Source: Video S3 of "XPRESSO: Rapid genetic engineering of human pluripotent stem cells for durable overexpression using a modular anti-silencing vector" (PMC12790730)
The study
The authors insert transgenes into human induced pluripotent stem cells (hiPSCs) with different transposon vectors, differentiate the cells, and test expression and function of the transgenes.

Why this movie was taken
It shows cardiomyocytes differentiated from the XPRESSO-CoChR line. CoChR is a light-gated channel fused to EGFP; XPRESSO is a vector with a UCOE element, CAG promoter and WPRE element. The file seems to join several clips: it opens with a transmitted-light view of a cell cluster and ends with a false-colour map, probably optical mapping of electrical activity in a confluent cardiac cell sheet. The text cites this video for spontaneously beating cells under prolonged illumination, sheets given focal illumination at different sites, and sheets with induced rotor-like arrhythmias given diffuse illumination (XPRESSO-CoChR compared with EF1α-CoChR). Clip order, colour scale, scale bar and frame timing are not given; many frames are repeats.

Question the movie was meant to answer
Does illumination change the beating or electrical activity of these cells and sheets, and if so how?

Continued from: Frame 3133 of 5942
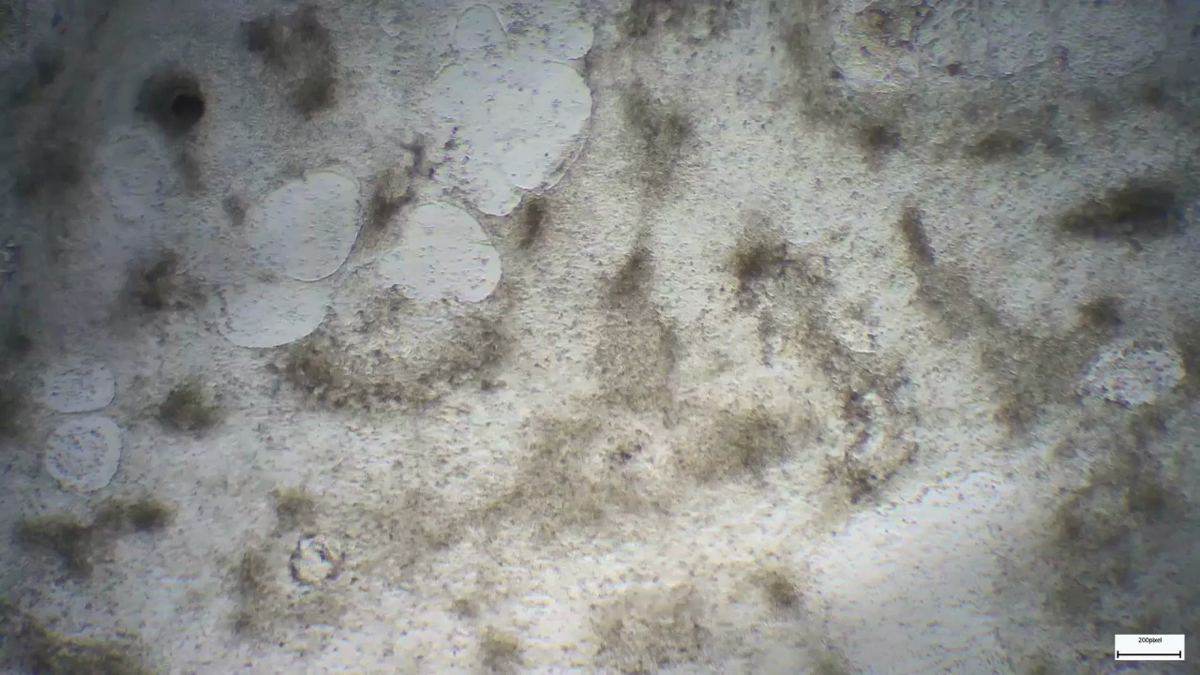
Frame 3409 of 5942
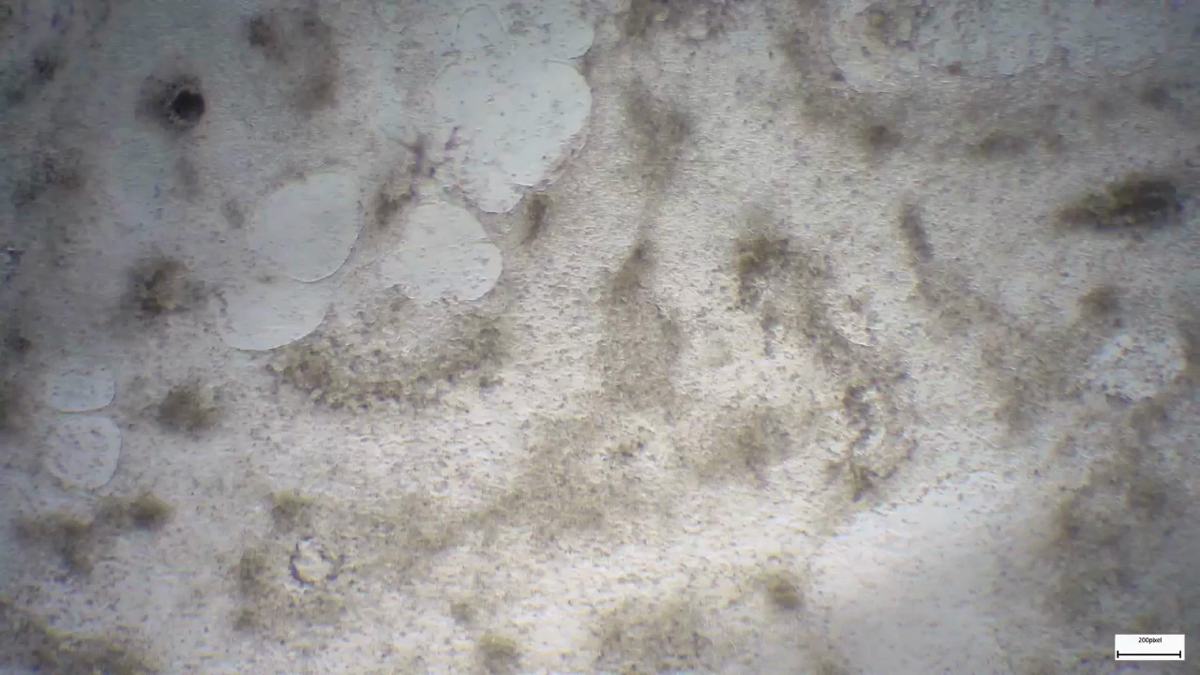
The cardiomyocyte network beats fast, then falls still under the stimulating light. Before illumination the tissue has moved between every pair of sampled views, alternating between two arrangements of the central ridges, the broken strand beside them and the thick ridge near the edge, so the cycle is far shorter in frames than the single cluster's and may be too short for these samples to time.

Under light the ridges, strand and window margins hold their places from the first clear lit view to the last, for about 80 frames. Fine texture stays sharp in the very places that moved most, so a long exposure averaging over beats does not explain the stillness. The held posture lies between the two extremes of the beat, so it does not show whether the cells are slack or hold some steady tension. CoChR current probably keeps the network depolarized, with sodium channels inactivated, and no ridge escapes to drive the others.

The lit views do not map CoChR-EGFP: the rounded windows glow while thick ridges stay dark, so mostly background or transmitted light is being shadowed. Transmitted light has just returned and the tissue keeps the posture it had under illumination; the paler look is exposure resetting, so renewed contraction is not shown.

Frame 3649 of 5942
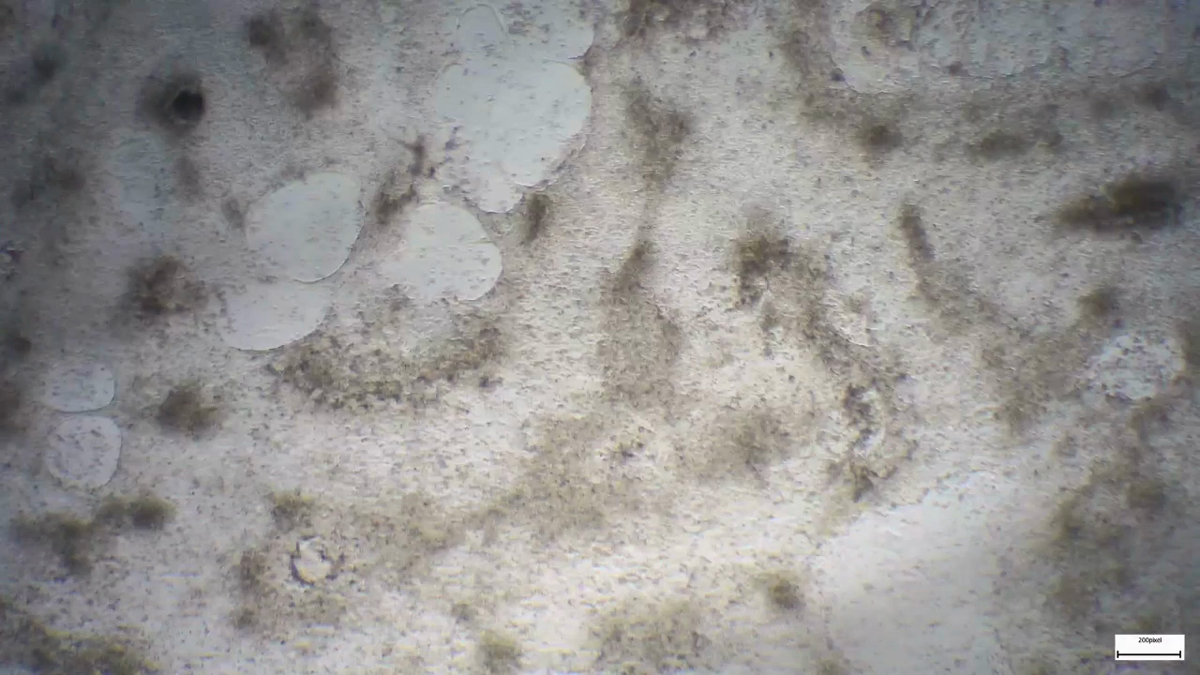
The cardiomyocyte network stays still for about 100 frames after the light goes off, then starts beating again, so the first silencing is reversible. Ridges, strand and windows hold their places while brightness settles, which argues against simply repeated frames. Movement then returns, small in its first view, and the tissue soon shifts between every pair of views as it did before light.

The white viewing light cannot be what held the cells, because the beating before and after runs under it. CoChR should close quickly, so the pause probably reflects a slower step: pacemaker cells recovering their diastolic drive, pumps clearing sodium gained through the channel, or conduction needing to recover before one site can capture the sheet. The sampling cannot tell these apart.

A second exposure follows, so brief that only one sampled view catches it between two near-black changeovers. In that view the tissue is already in the still posture, and the current view, back in transmitted light, keeps it. Whether so short a flash silences the network or merely interrupts a beat depends on how long the stillness lasts. Attachments are unchanged, which argues against gross damage.

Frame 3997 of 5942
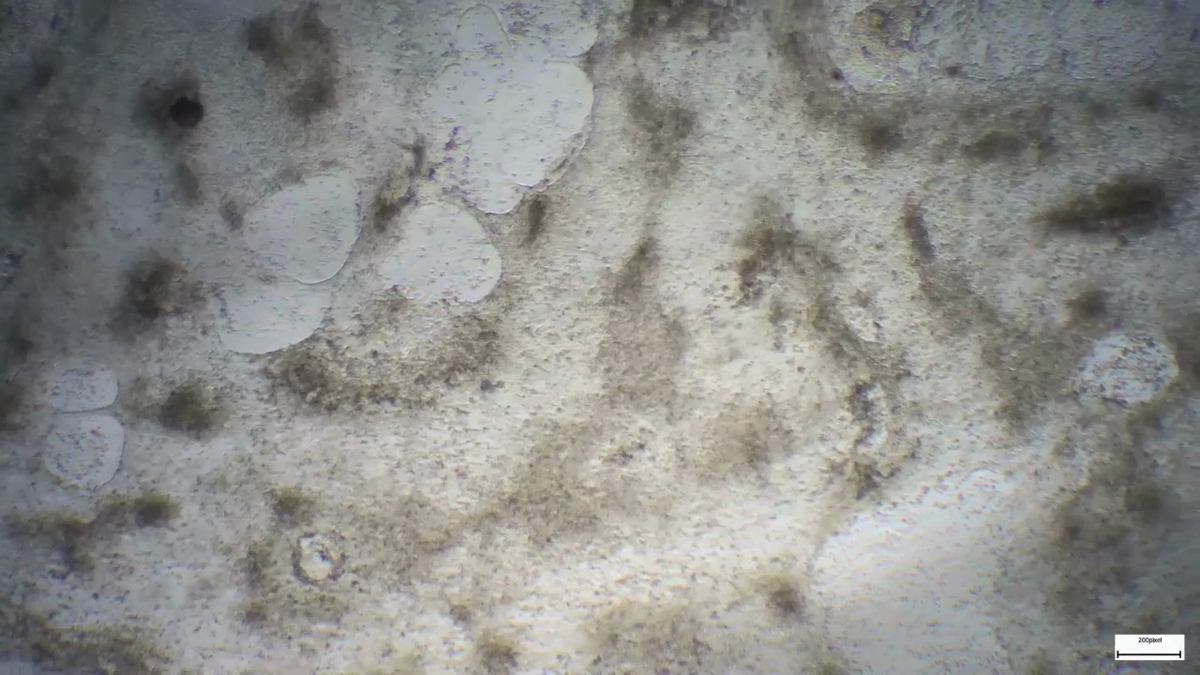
A very brief exposure is enough to quiet the cardiomyocyte sheet for far longer than the flash itself. After it the ridges, strand and windows stay in place for about 100 frames, and only then does motion return, weakly at first and soon between every pair of views. This is about the same pause as followed the earlier, several times longer exposure. A lag that hardly depends on light dose points away from sodium accumulation as its main cause and toward something a single light-driven depolarization can do, such as resetting or extinguishing the activity that sustained the fast rhythm. A sheet held at a high rate by re-entry, for instance, could be stopped by one synchronous depolarization and then wait for a pacemaker; this is a guess, since no electrical map is shown here.

Once beating resumes, the thick ridge at the edge of the view swings toward the central mound in some views and away from it in others, passing both sides of its resting place, while the mound shifts slightly the opposite way and more distant windows move less. Stage drift cannot do this. Regions probably pull on one another at different times, so the motion combines active shortening and passive stretch. No excitation light is present, and the last views catch the sheet still beating.

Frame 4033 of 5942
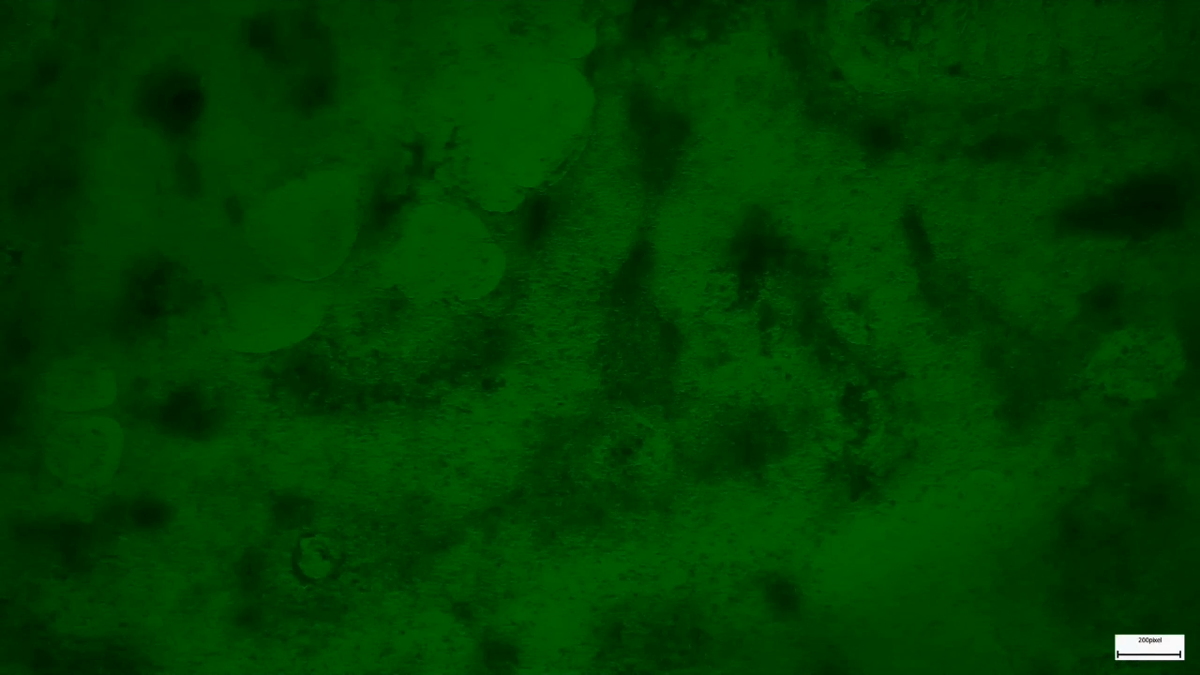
The cardiomyocyte sheet goes from beating to still as the stimulating light comes on, so CoChR is probably open. The first, washed-out lit view still resembles the drawn-in arrangement that the thick edge ridge had just before; by the next lit view the ridge has moved back outward and the mound beside the central ridge has regained its dark core, giving the same still posture seen during the earlier exposures.

Arrest thus seems to set in within a beat or so of light onset. Light could also have triggered one beat before block took hold, but the dark changeover and the washed-out exposure would hide it. The posture lies between the extremes of the beating motion, so it shows that the sheet is not locked at peak shortening, but not that the cells are fully relaxed; a modest steady tension shared across the network would look the same. This contrasts with the single cluster, which was clearly held contracted by light.

Cell-free windows again glow beside shadowed ridges, so this signal marks illumination and background rather than CoChR-EGFP distribution. Only continued stillness would separate a true pause from an ordinary gap between beats.

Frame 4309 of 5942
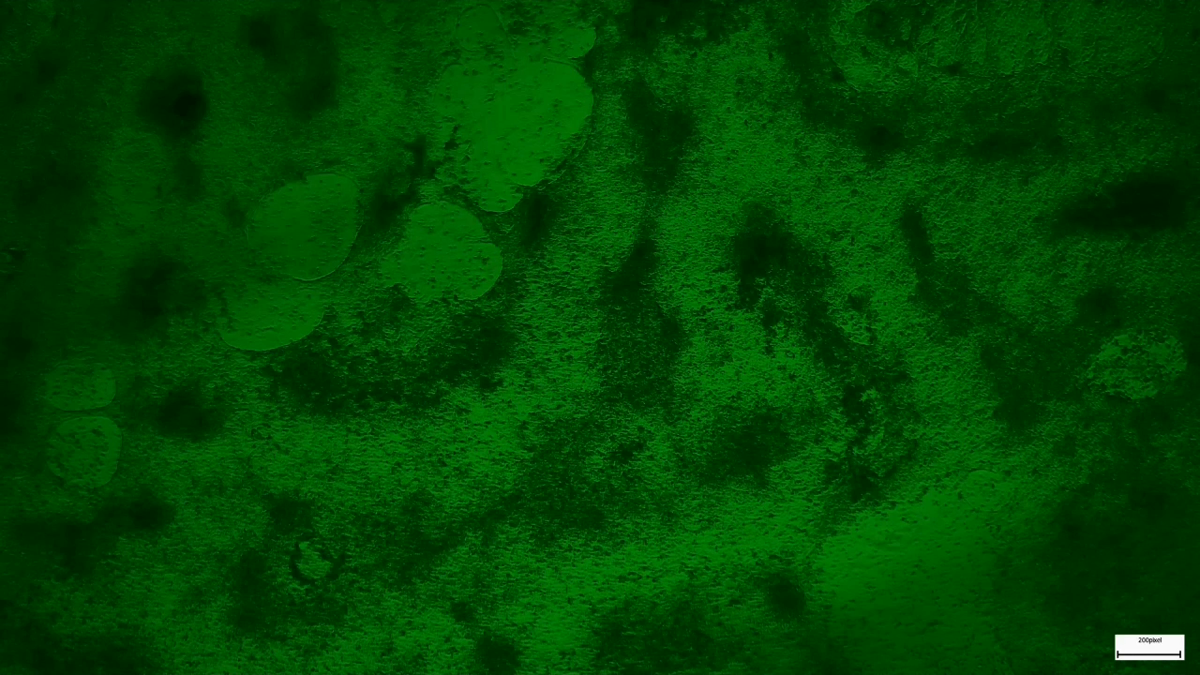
The cardiomyocyte sheet stays mechanically silent under continued light, strong evidence of silencing across a network. The thick edge ridge, rounded windows, central mound and strand hold their places in every view across nearly 300 frames, whereas without light the tissue had moved between almost every pair of views taken at the same spacing. Beats frequent enough to show so readily before could hardly all fall between samples now, and texture stays sharp where motion had been largest, so blur is not hiding them.

Enough CoChR current must persist after any early desensitization to keep sodium channels inactivated. In engineered human heart tissue, sustained opening of a cation channelrhodopsin likewise held the membrane depolarized and reversibly stopped contraction (PMC10730631). No ridge visibly escapes, so pacemaker cells that express little CoChR, or lie outside the light, are probably held through gap junctions or cannot drive their blocked neighbours. The steady posture also argues against light pacing the sheet so fast that visible beats blend together.

The growing brightness and grain affect cell-free windows as well as tissue, so they probably reflect exposure or video encoding rather than rising CoChR-EGFP. Recovery in darkness remains to be seen.

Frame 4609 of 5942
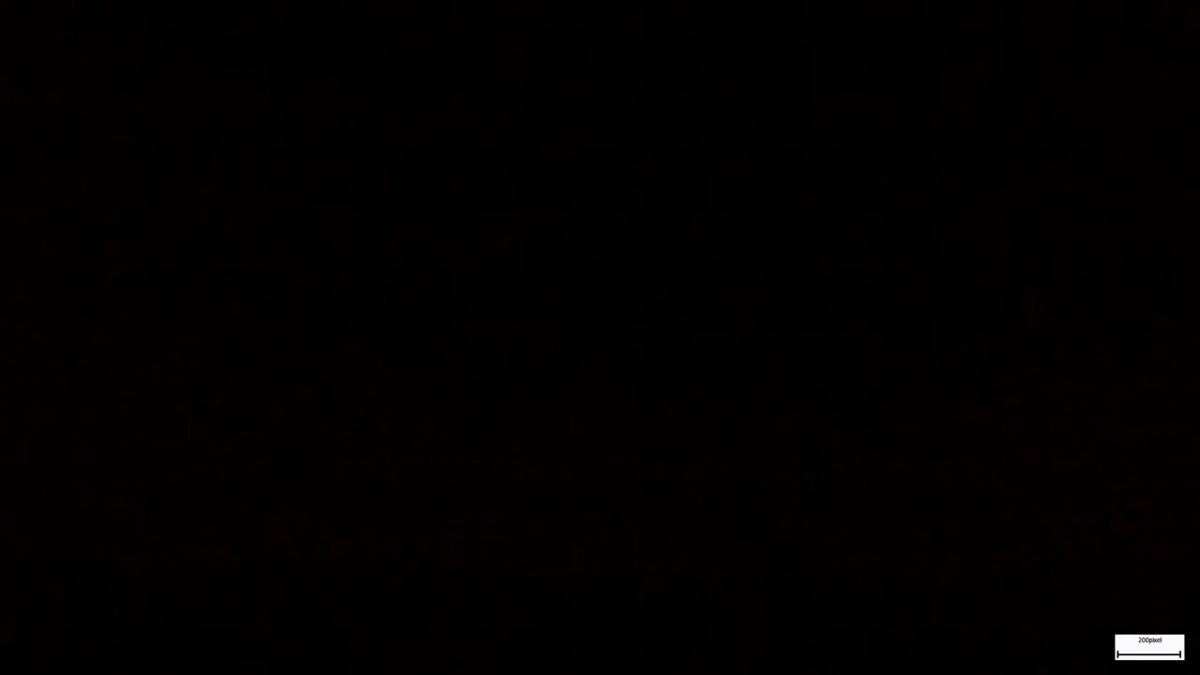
The cardiomyocyte sheet stays still until the stimulating light goes off, making the quiet spell almost 600 frames long and the case for network-wide silencing strong. The thick ridges, central mound and window margins hold their places in every lit view, with no creeping contraction and no ridge resuming beats on its own. If CoChR is responsible, its current has not declined enough to let pacemaker cells escape, and calcium removal keeps pace with any entry well enough that tension does not visibly build. The two earlier exposures were far shorter, so this one shows that the block can be maintained, not merely started.

Brightness has levelled off, so its earlier rise does not suggest accumulating CoChR-EGFP.

The view is now almost black and carries no readable tissue detail, probably the changeover between light sources. Once unlit, CoChR should close, allowing potassium currents to repolarize the cells, sodium channels to recover and pacemaker firing to resume. None of this is visible yet; a shared contraction in the next transmitted-light views would support it.

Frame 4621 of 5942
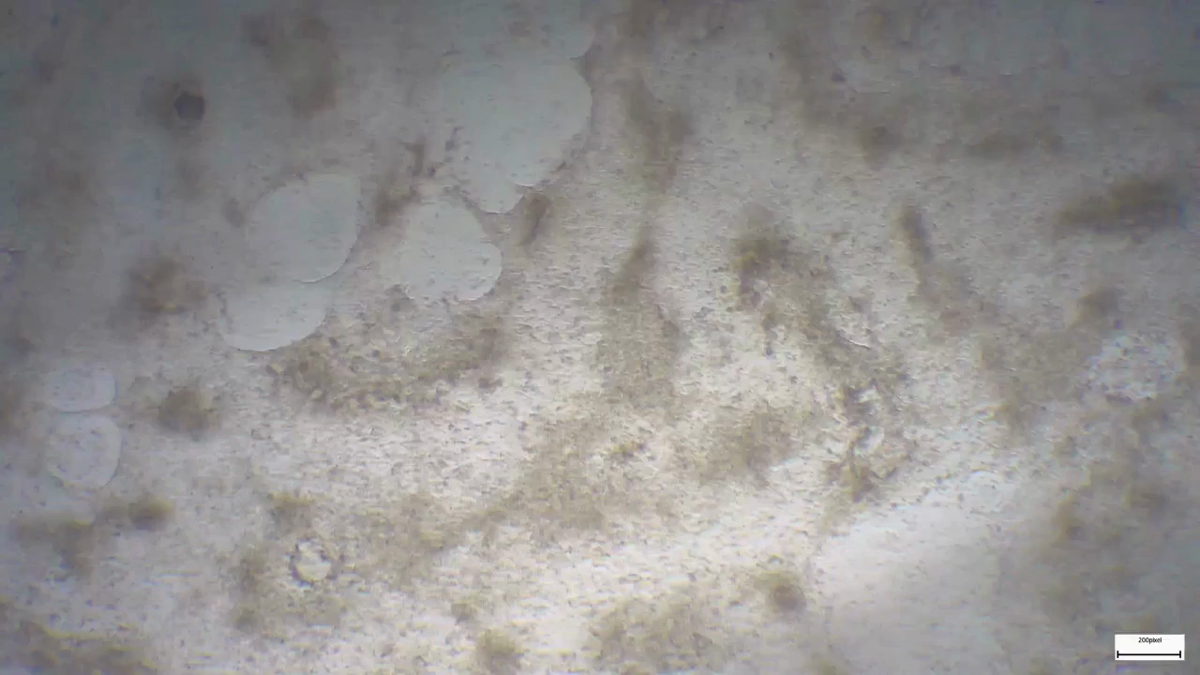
The cardiomyocyte sheet has come through the long exposure intact and is back in transmitted light, so CoChR has probably closed and the cells can begin recovering excitability. The rounded windows keep smooth margins and the diffuse, thick myocyte patches remain joined by granular thinner tissue, with no sign of widespread tearing, detachment or gross lasting contracture.

Renewed beating is not shown yet. The only readable views are too close together to reveal a shortening and relaxation cycle, and the central tissue's pale, soft look cannot be taken as the contracted arrangement while exposure is still resetting. White light contains some blue, but this culture contracted under transmitted light before, so any residual CoChR current is probably too small to block it.

Recovery now probably depends on repolarization freeing sodium channels and on pumps clearing any sodium loaded through CoChR. Shared inward movement of ridges and window margins would show that pacemaker firing and coupling have returned.

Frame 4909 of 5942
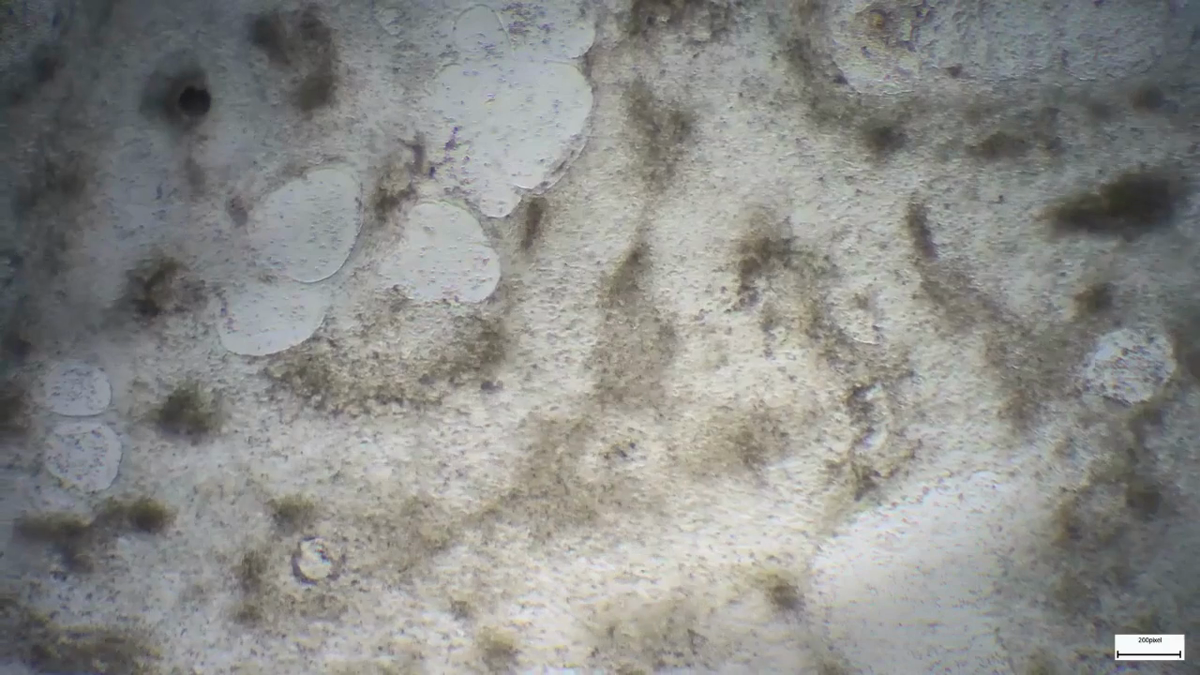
The cardiomyocyte sheet recovers from the long exposure: it stays still for about 110 frames after light-off and then beats again until the clip ends. In the quiet views ridges, windows and mound keep the posture they had under light while exposure settles. Motion then returns gradually, a slight shift first, then clear movement between every pair of views. By the later views the thick edge ridge again swings toward the central tissue by as much as before the exposure, and the strand beside the central ridge shifts with it, so this is sheet-wide beating and not a local twitch or a focus change.

Network silencing is therefore reversible even after a hold lasting hundreds of frames. The delay is much the same as after the two shorter exposures, one of them only a brief flash. Sodium loading through CoChR should have grown with exposure, so it probably does not set this delay; a fixed recovery step, such as a pacemaker site regaining its drive and recapturing the sheet, fits better.

The small first movements may mean that only part of the network is excited at first, or that each early contraction is weak. Motion alone cannot separate these.

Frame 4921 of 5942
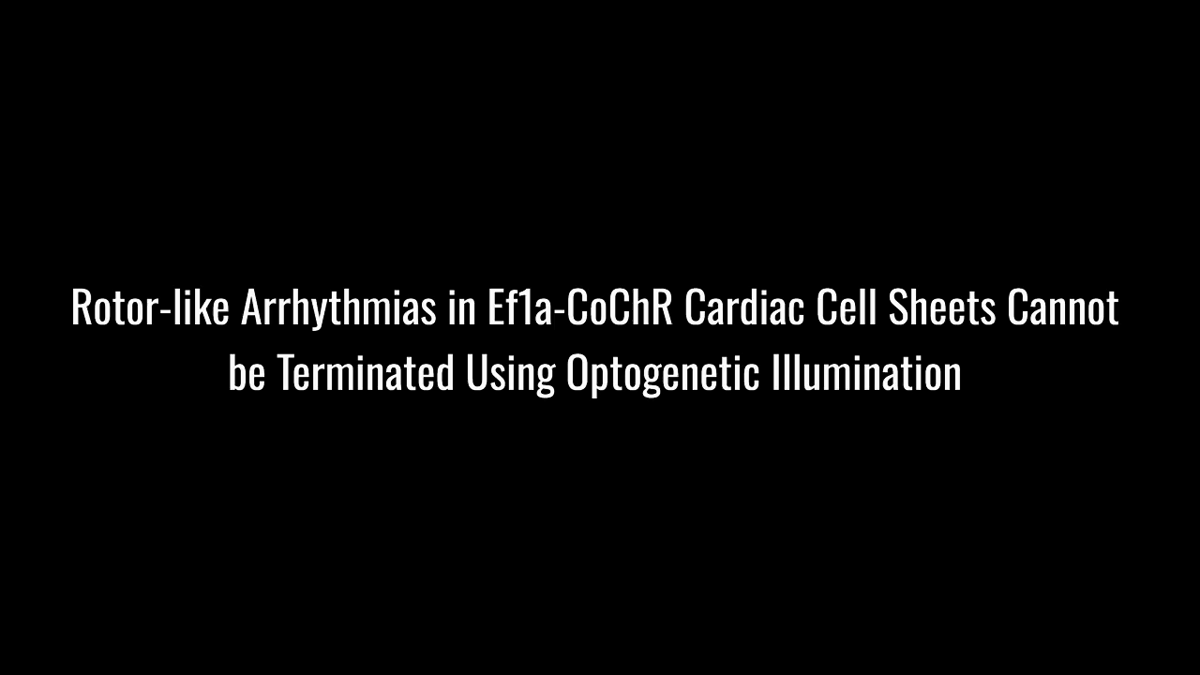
The experiment now turns from spontaneous beating to re-entry in a different line, EF1α-CoChR. The title card says light cannot terminate its rotor-like arrhythmias, but no sheet is visible yet, so this remains the authors' claim. The previous culture was still beating in its last views.

A rotor needs no pacemaker: a wave of excitation circles continuously, re-entering tissue that has just recovered. Light can stop it by exciting the excitable gap ahead of the wavefront or by holding tissue in its path depolarized and refractory (PMC6563676), leaving no way around. If EF1α drives too little CoChR, perhaps because the promoter is partly silenced during differentiation, the current would be too small or patchy. Gap junctions would then let unexpressing neighbours drain it, and the wave could persist.

Persistent circling after light would support this, although weak illumination or a particularly stable rotor could give the same failure; the XPRESSO-CoChR comparison therefore matters.

